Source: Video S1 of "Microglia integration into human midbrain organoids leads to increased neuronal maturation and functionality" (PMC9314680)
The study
The authors derive macrophage precursors from human iPSCs of three healthy donors (lines K7, 163 and EPI), differentiate them into microglia, and add precursors to iPSC-derived midbrain organoids to study the effects on the other cells.

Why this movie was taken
It is part of the basic testing of the microglia, grown alone in 2D without organoids, before they are used in organoids. It shows line K7; companion movies show the other two lines. Cells in a chamber slide were given zymosan A (S. cerevisiae) BioParticles and imaged live on a spinning-disc microscope. Cells appear in grey transmitted light; green is presumably the fluorescent zymosan (the paper does not state the colour for this movie). 100 frames were acquired over 3053.66 s (about 31 s apart, about 51 min), then edited into a video, so playback may not map evenly onto real time. No clock is visible in the frames supplied. The movie opens with one labelled field (scale bar 50 µm) and ends with a wide view (50 µm) beside two closer views (20 µm).

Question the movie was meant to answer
How do these cells interact with zymosan particles over time, and do they take them up?

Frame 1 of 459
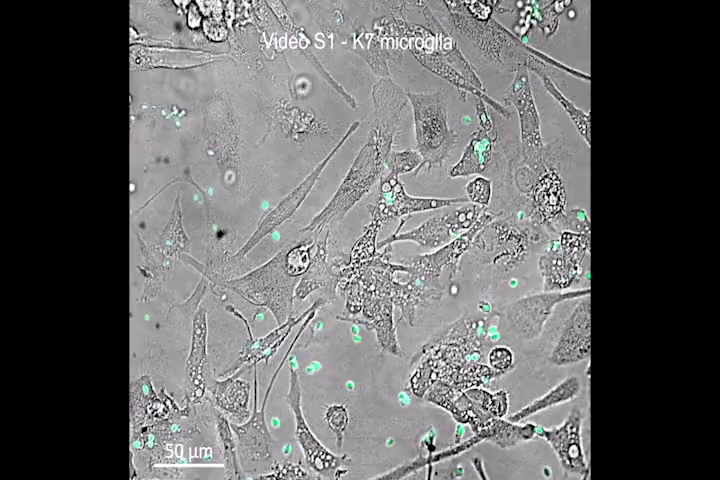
These are human microglia made from iPSC-derived macrophage precursors (line K7), grown without neurons and offered zymosan, the glucan- and mannan-rich wall of yeast. In macrophages, Dectin-1 is the main receptor that binds and engulfs it: blocking Dectin-1 lowers zymosan uptake by human macrophages (PMC10341562). Complement receptor 3 and the mannose receptor can contribute, while TLR2 is best known for driving the inflammatory response. Actin then pushes membrane around the particle as a phagocytic cup, which seals into a phagosome that moves inward and fuses with lysosomes. The experiment asks whether these cells find, bind and engulf such prey within about 51 minutes.

The culture is already mixed in state. Some cells are stretched into long bipolar spindles, others lie flat with fine spiky edges, and a few are rounded. Many hold clear vacuoles, probably endosomal or macropinocytic compartments, so active membrane uptake is likely but not shown.

Much of the prey is still free: single particles, roughly 5 µm and presumably the fluorescent zymosan, lie on bare substrate between cells. Others coincide with cell bodies, including a dense cluster in one compact cell and two particles along a spindle cell. At the top of a large group of vacuolated cells, one particle has a ragged dark border, which may be membrane already folding around it. Contact has therefore probably begun before filming, but a single overlay cannot separate engulfed particles from ones resting on the surface. Particles that travel with a cell, or are drawn inward from its edge, would argue for uptake.

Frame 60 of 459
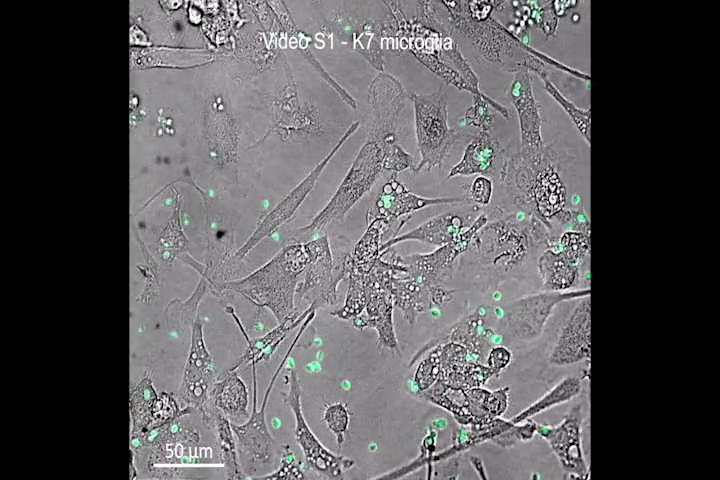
The microglia are already taking prey as the film opens. The particle at the top of the vacuolated group loses its ragged dark border within the first few images and stays at the cell edge, as expected when actin disassembles behind a closing cup. In a spread cell at the far side of the field, dark ruffles rise around a particle at its lower edge, and the particle then lies inside the outline. Neither case shows a sealed membrane, so engulfment is likely but unproven.

Binding is clear elsewhere. A clump just outside the vacuolated group moves about 7 µm to its margin and stays there, perhaps pulled by receptor-linked actin, though free particles drift too. Beside the central cell cluster, one particle of a free pair docks at the edge, where a dark pocket forms around it, while its partner drifts off over bare substrate. Contact is what holds prey in place. Particles keep coming into focus, so zymosan is probably still settling.

Ruffling does not always capture: a membrane loop beside the same cluster rises next to another particle and folds away without taking it. A rounded, vacuolated cell meanwhile spreads almost flat onto its large neighbour as protrusion overtakes cortical tension. Zymosan in the compact and spindle cells stays with its host, and signal strengthens in an elongated vacuolated cell.

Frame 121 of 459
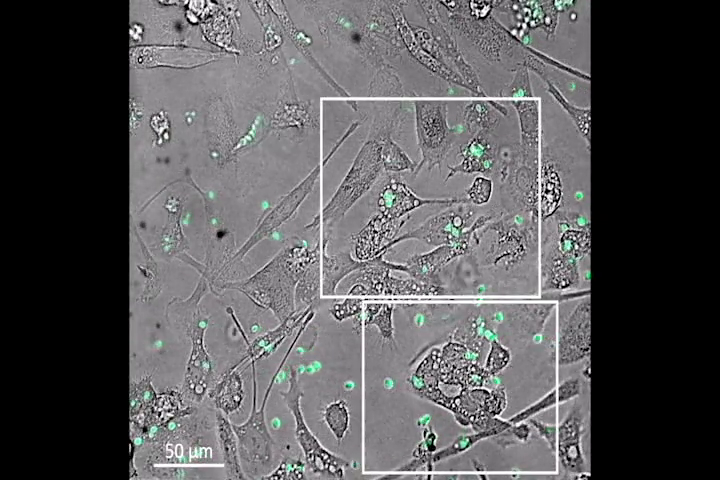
Several microglia now wrap and take prey, so the cells look like active handlers. At the vacuolated group, a dark fold rises beside the zymosan clump while the neighbouring cell is still round, loops around the nearer particle, tightens into a dark border, then smooths as the clump lines up with the group's other prey. The rounded cell becomes a teardrop whose tip meets the clump as the border tightens and then stays there. Actin-driven protrusion after receptor contact is likely for both.

The same order appears elsewhere. At the group's far corner, a dark rim grows around the clump docked there, which then lies inside the outline. In a slender vacuolated cell, jagged membrane surrounds a particle on its flank, and the particle ends up among the vacuoles. In the spread cell at the far side of the field, a particle near its tip gains a ragged dark border that is still present. Inward movement after wrapping favours engulfment, though no sealed membrane is visible.

The vacuolated cell with a long process rounds its body and keeps its zymosan, and the compact cell's cluster regroups as its outline changes, both as expected for phagosomes carried in cytoplasm. A granular neighbour contracts into an oval as contacts below it open. Elsewhere a particle chain comes into focus on or beside a very flat cell, so prey is still settling.

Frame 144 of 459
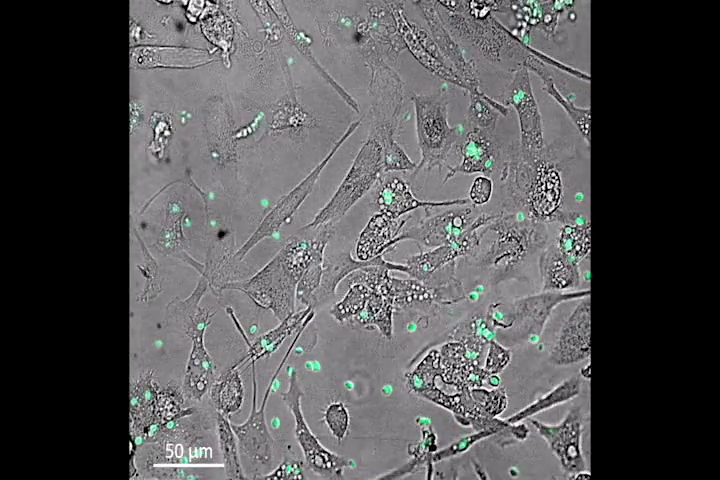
The microglia are holding the prey they have captured and building tighter contacts with particles at their edges. In the vacuolated group, the teardrop cell broadens into a wedge but still touches the zymosan clump, so this contact outlasts the shape change and looks more like adhesion than chance overlap. A particle at the group's margin, near that cell's base, now sits within a sharp dark rim. This could be a closing cup or a new phagosome, although a refractile particle on the membrane could look similar.

To the left, a slender cell with zymosan at its tip fans into fine spikes around it, probably actin-rich filopodia. Just above the vacuolated group, a flat cell's edge now curves beside another particle, an early cup candidate.

Zymosan clusters in the long-process cell and compact cell stay with their hosts. This favours retention, but closure and lysosomal delivery remain unproven. Several free particles hardly move, so capture is still local and selective by contact.

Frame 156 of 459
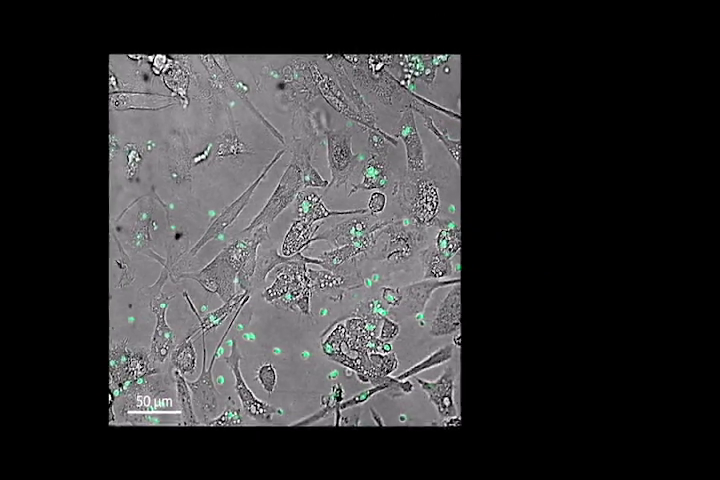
The clearest step towards uptake is in the flat cell just above the vacuolated group. Its edge was an open curve beside a zymosan particle, and it now forms a nearly complete loop around it. The loop develops progressively while the particle stays inside, which strengthens the earlier cup candidate. Receptor binding is probably driving actin-rich membrane around the prey. However, the loop is clearly wider than the particle, so it looks more like an encircling ruffle than a tight, zippered cup, and a ring in one focal plane does not prove that the membrane has sealed over the top.

Elsewhere, the microglia mainly hold what they have. The dark-rimmed particle keeps its place and rim at the group's margin, and the wedge cell remains beside its clump. Clusters in the compact and long-process cells also stay with their hosts, while several free particles keep their positions between cells. The view is zooming out, so the cells' apparent shrinkage is not contraction.

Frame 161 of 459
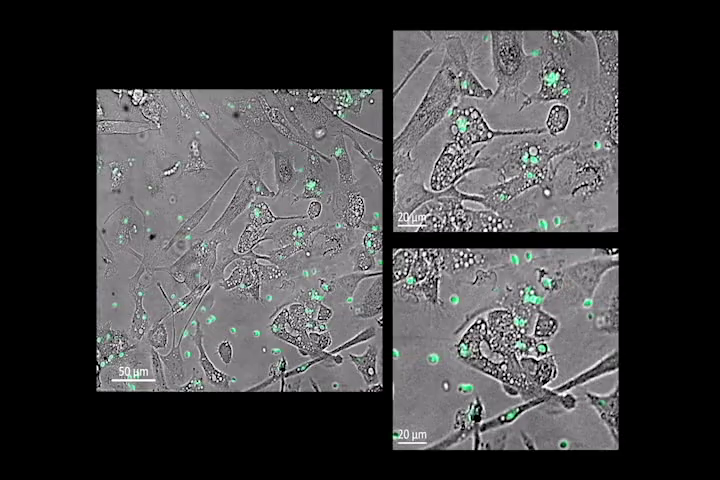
The flat cell above the vacuolated group has pulled its membrane in around the prey. The wide loop becomes a ragged dark tuft on the zymosan particle, then a compact border hugging it. A ruffle drawn inward by actin and myosin could do this, bringing membrane close enough for receptors to zipper around the yeast wall. It makes uptake more likely than the loop alone did, but does not show a sealed phagosome. The tightening spans only two or three successive images, probably one to two minutes, a plausible pace: in a mouse macrophage line, cups around zymosan form and become phagosomes within minutes (PMC4502309).

In the closer views, one dark rim still encloses the particle at the vacuolated group's margin, consistent with a cup or phagosome. Zymosan also lies among large clear vacuoles in the long-process cell and the elongated cell below it. Those vacuoles may be endosomes or phagosomes, though surface prey could overlap them. The small triangular cell above the long-process cell starts to raise a refractile projection, so reshaping continues, while several free particles remain uncaptured.

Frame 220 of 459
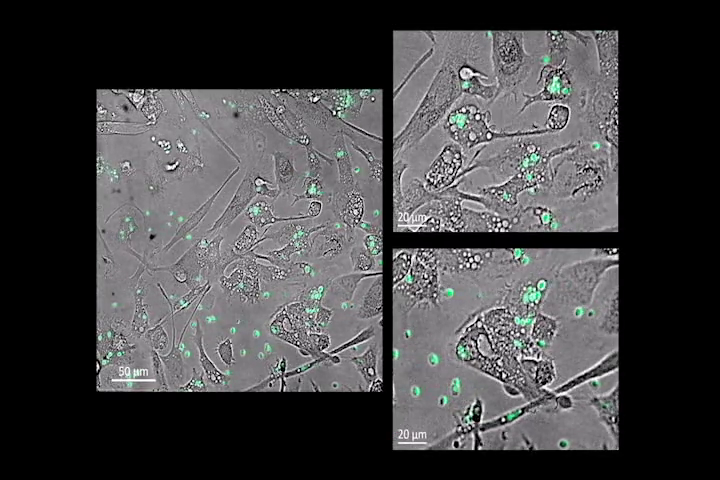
The microglia repeat the capture sequence, which makes it look like a regular way of taking prey. Just below the elongated vacuolated cell, a thin ruffle starts beside the clear vacuoles of a flat neighbour, so it probably belongs to that cell. It lengthens into an arch that reaches a free zymosan pair, then tightens into a compact dark border around one particle. Actin probably drives the extension, with receptor binding and contraction drawing the membrane in.

The elongated cell catches prey more quietly. A free particle moves up to its lower edge, stays there, then dims and loses focus under dark specks of membrane. It may be starting to enter, or only shifting in height.

The earlier capture has moved on. In the flat cell above the vacuolated group, the ragged border smooths away and its particle shifts a few micrometres to sit against that cell's zymosan cluster. Actin disassembly after engulfment, then inward transport, would explain this, although a bound particle could also be carried along the surface.

At the group's margin, the wedge cell flattens and closes the gap to its neighbours while the rim around the particle there fades. The particle may have been engulfed, or simply covered or left slightly out of focus. Below the long-process cell, its vacuolated neighbour shortens and pulls away.

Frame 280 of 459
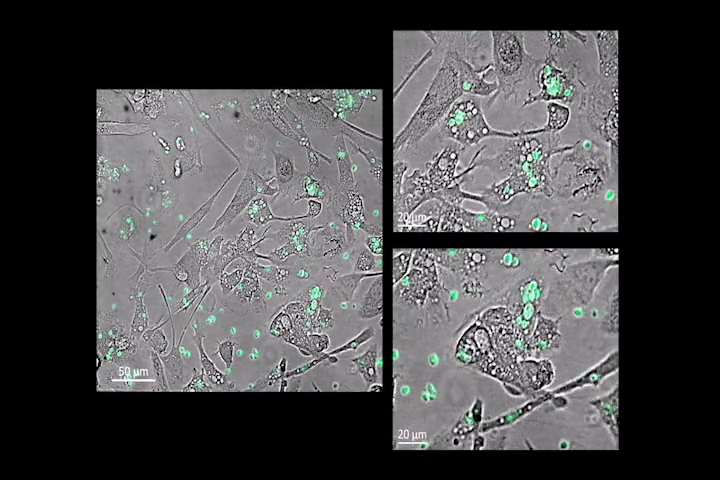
The microglia now complete captures more than once. At the flat cell with clear vacuoles, below the elongated cell, a ruffle still works around the zymosan pair, opens briefly into a loop, and then its dark border disappears. The pair ends smooth-edged and about 8 µm closer to that cell's vacuoles, away from the elongated cell. Actin disassembly after engulfment and inward pulling would explain this, but no membrane seal is visible. In the elongated cell, the particle that had dimmed at its edge returns to focus about 5 µm further in, among the other beads, so it too was probably taken up.

The compact spiky cell reaches for prey. A broad ruffle folds around the particle just outside it, then draws it in against the cluster, which looks denser.

The thin spindle cell shows a second route. A particle beside its shaft gains a rim as the edge bulges around it, then lies within the cell's outline, so spindle-shaped cells probably engulf prey too.

In the vacuolated group, dark membrane folds appear around particles between the two clumps, which soon form one continuous column that then holds. Meanwhile, the oval vacuolated neighbour of the long-process cell flattens and spreads again, so its earlier shortening was reversible.

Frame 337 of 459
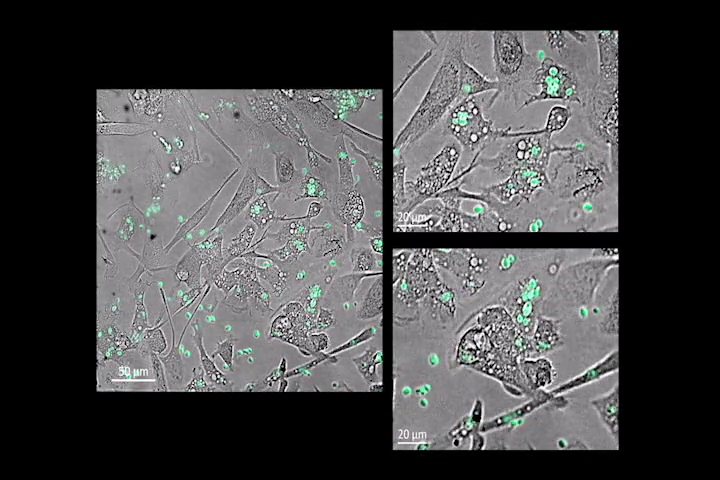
The microglia keep feeding, and another capture unfolds at the edge of the spread granular cell above and to the left of the vacuolated group. Its flat, spiky margin extends past a free zymosan particle. The particle then gains a ragged dark border and shifts about 4 µm towards the cell body. Actin protrusion followed by receptor-linked inward pulling would explain this order, though closure is not visible. The vacuolated cell that spread onto its neighbour early in the film also gains: its one or two beads become a row of about four along its edge.

A caution returns: near the captured zymosan pair, a similar dark ruffle with no zymosan inside persists at first, then disappears. Ruffling also occurs without prey, perhaps for macropinocytosis, so a dark border alone is weak evidence of uptake.

Handling continues inside the cells. The compact cell's zymosan now appears as distinct beads within a flatter body, while the elongated cell redistributes its prey beside large clear vacuoles. The long-process cell's oval neighbour tightens again, so its contractility cycles. In the vacuolated group, the lower wedge cell shrinks into a ragged form, but the prey column holds. New particles also reach the spindle cell's edge.

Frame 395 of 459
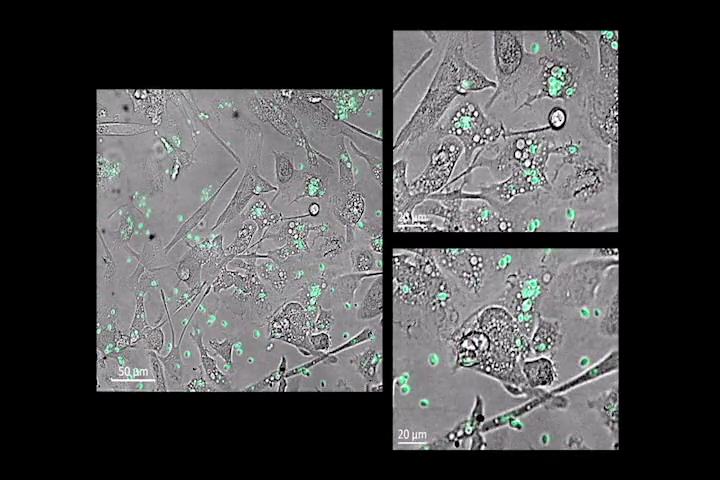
The microglia are still gathering prey, and one capture follows the familiar sequence. At the arched edge of the vacuolated cell below the elongated one, a free zymosan particle gains a ragged dark border, which then smooths away as the particle comes to lie within the spreading cell. Actin-driven engulfment fits, although closure is not visible. The elongated cell shows a different mode: prey on its slender side process shifts roughly 5 µm inward as the process thickens and turns spiky around it, probably by receptor tethering and actin retraction.

In the vacuolated group, clear compartments beside zymosan become larger and sharper, consistent with vacuole fusion or fluid uptake. A thin process from the granular neighbour touches this region, then frays and largely disappears, so the contact is temporary.

The teardrop-shaped body at the end of the thin stalk steadily rounds into a refractile sphere. Loss of adhesion and cortical contraction could explain this; mitosis or early death cannot be distinguished. The long-process cell's oval neighbour flattens again, continuing its contractile cycle.

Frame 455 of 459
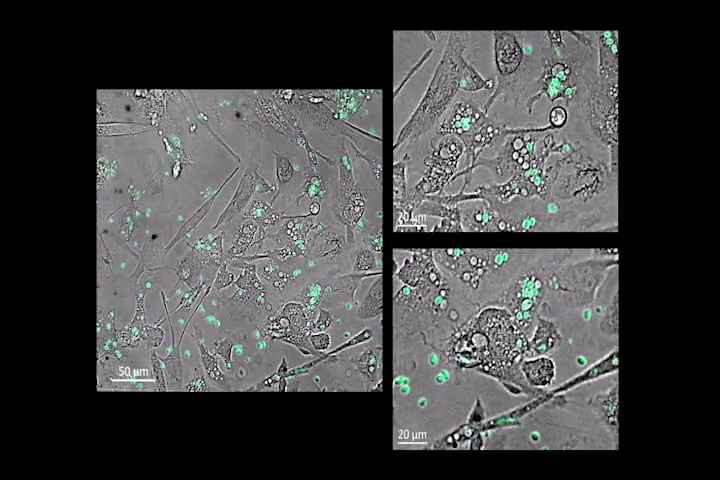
The microglia keep taking up prey to the end of the film. The spindle cell gives the clearest case: zymosan bulging from its shaft is drawn flush within the cell outline, where it then stays, as expected for engulfment into a narrow cell body. In the vacuolated group, dark folds rise beside the prey column, near a faint particle and a clear round compartment. The compartment draws in against the column while the folds thin and fray. This may be macropinocytosis alongside phagocytosis, and the faint particle is not clearly taken in. The large compartment at that group's edge also reorganises, probably through membrane fusion and fission.

The rounded body on the stalk stays a single sphere, neither dividing nor visibly fragmenting. A new free pair appears on bare substrate, so prey supply continues.

Overall, repeated wrapping, inward movement and retention make uptake very likely. Optical sections or a pH-sensitive label would be needed to prove sealing and acidification.

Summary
Microglia catch zymosan mainly by local contact. In macrophages generally, Dectin-1 binds the yeast wall, actin wraps membrane around it, and the phagosome moves inward. The recording lasted about 51 minutes. The movie shows about 64 distinct images of the 100 acquired, one roughly every 7 frames, so each stands for roughly 31-48 s.

At frame 1, particles lay free or coincided with a few cells, and one already had a ragged border. Prey kept arriving, probably by settling: the in-focus fluorescent area rose about 60% by frame 143. From the start, cells wrapped and took in particles at their edges (frames 1-60), and several did so between frames 60 and 144. Between frames 128 and 161, a flat cell above the vacuolated group looped membrane around a particle, then tightened it into a dark border. By frame 199 the border had smoothed and the particle lay against that cell's cluster. Similar sequences followed elsewhere (frames 161-280, 280-337 and 337-395), while a spindle cell drew bulging prey flush with its outline by frame 433. Many cells ended with prey clustered beside clear vacuoles, although free particles remained. Cell shapes changed throughout, with some contractions reversing.

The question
The microglia contact, wrap, pull in and retain zymosan, so uptake is very likely. The best evidence in this movie is the sequence at frames 128-199: open curve, loop, tight border, then a smoothed edge with the particle moved inward, over roughly 5-8 minutes. Repeats in several cells, from slender to spindle-shaped, make chance overlap unlikely. Overlays cannot show membrane sealing or lysosomal delivery, and ruffles also formed without prey. The paper's companion fixed confocal stacks and 3D reconstruction show zymosan inside IBA1-labelled K7 cells, which supports internalisation, though not for the individual particles followed here. No inhibitor or inert-particle control appears in this movie, so receptor dependence remains untested.

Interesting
1. Ruffles rose and vanished without prey (frames 22-60 and 276-320), and clear vacuoles enlarged beside zymosan (by frame 395). The microglia may drink fluid by macropinocytosis alongside phagocytosis. Confidence is moderate. Fluorescent dextran, with and without the inhibitor EIPA and zymosan, would test this.

2. Loading is uneven. The flat cell with a clear nucleus near the compact cell, and the oval vacuolated cell, show little or no prey while neighbours carry clusters. The fixed K7 stack shows a similar contrast: large, flat, weakly IBA1-labelled cells are empty, while several compact, brighter cells hold zymosan. This could reflect different receptor levels, maturity or cell identity, or simply fewer encounters. Confidence is high in the difference, low in its cause. Per-cell counts of contacts and captures, followed by IBA1 and Dectin-1 staining, would separate these.

3. The teardrop body on the thin stalk became a refractile sphere between frames 340 and 380. Its stalk seemed to fray where it met the long-process cell while staying attached to the body, which weakly favours a separate cell that is detaching, dying or entering mitosis. Confidence is high in the rounding, low in its meaning. Membrane, DNA and annexin V labels with longer imaging would tell.

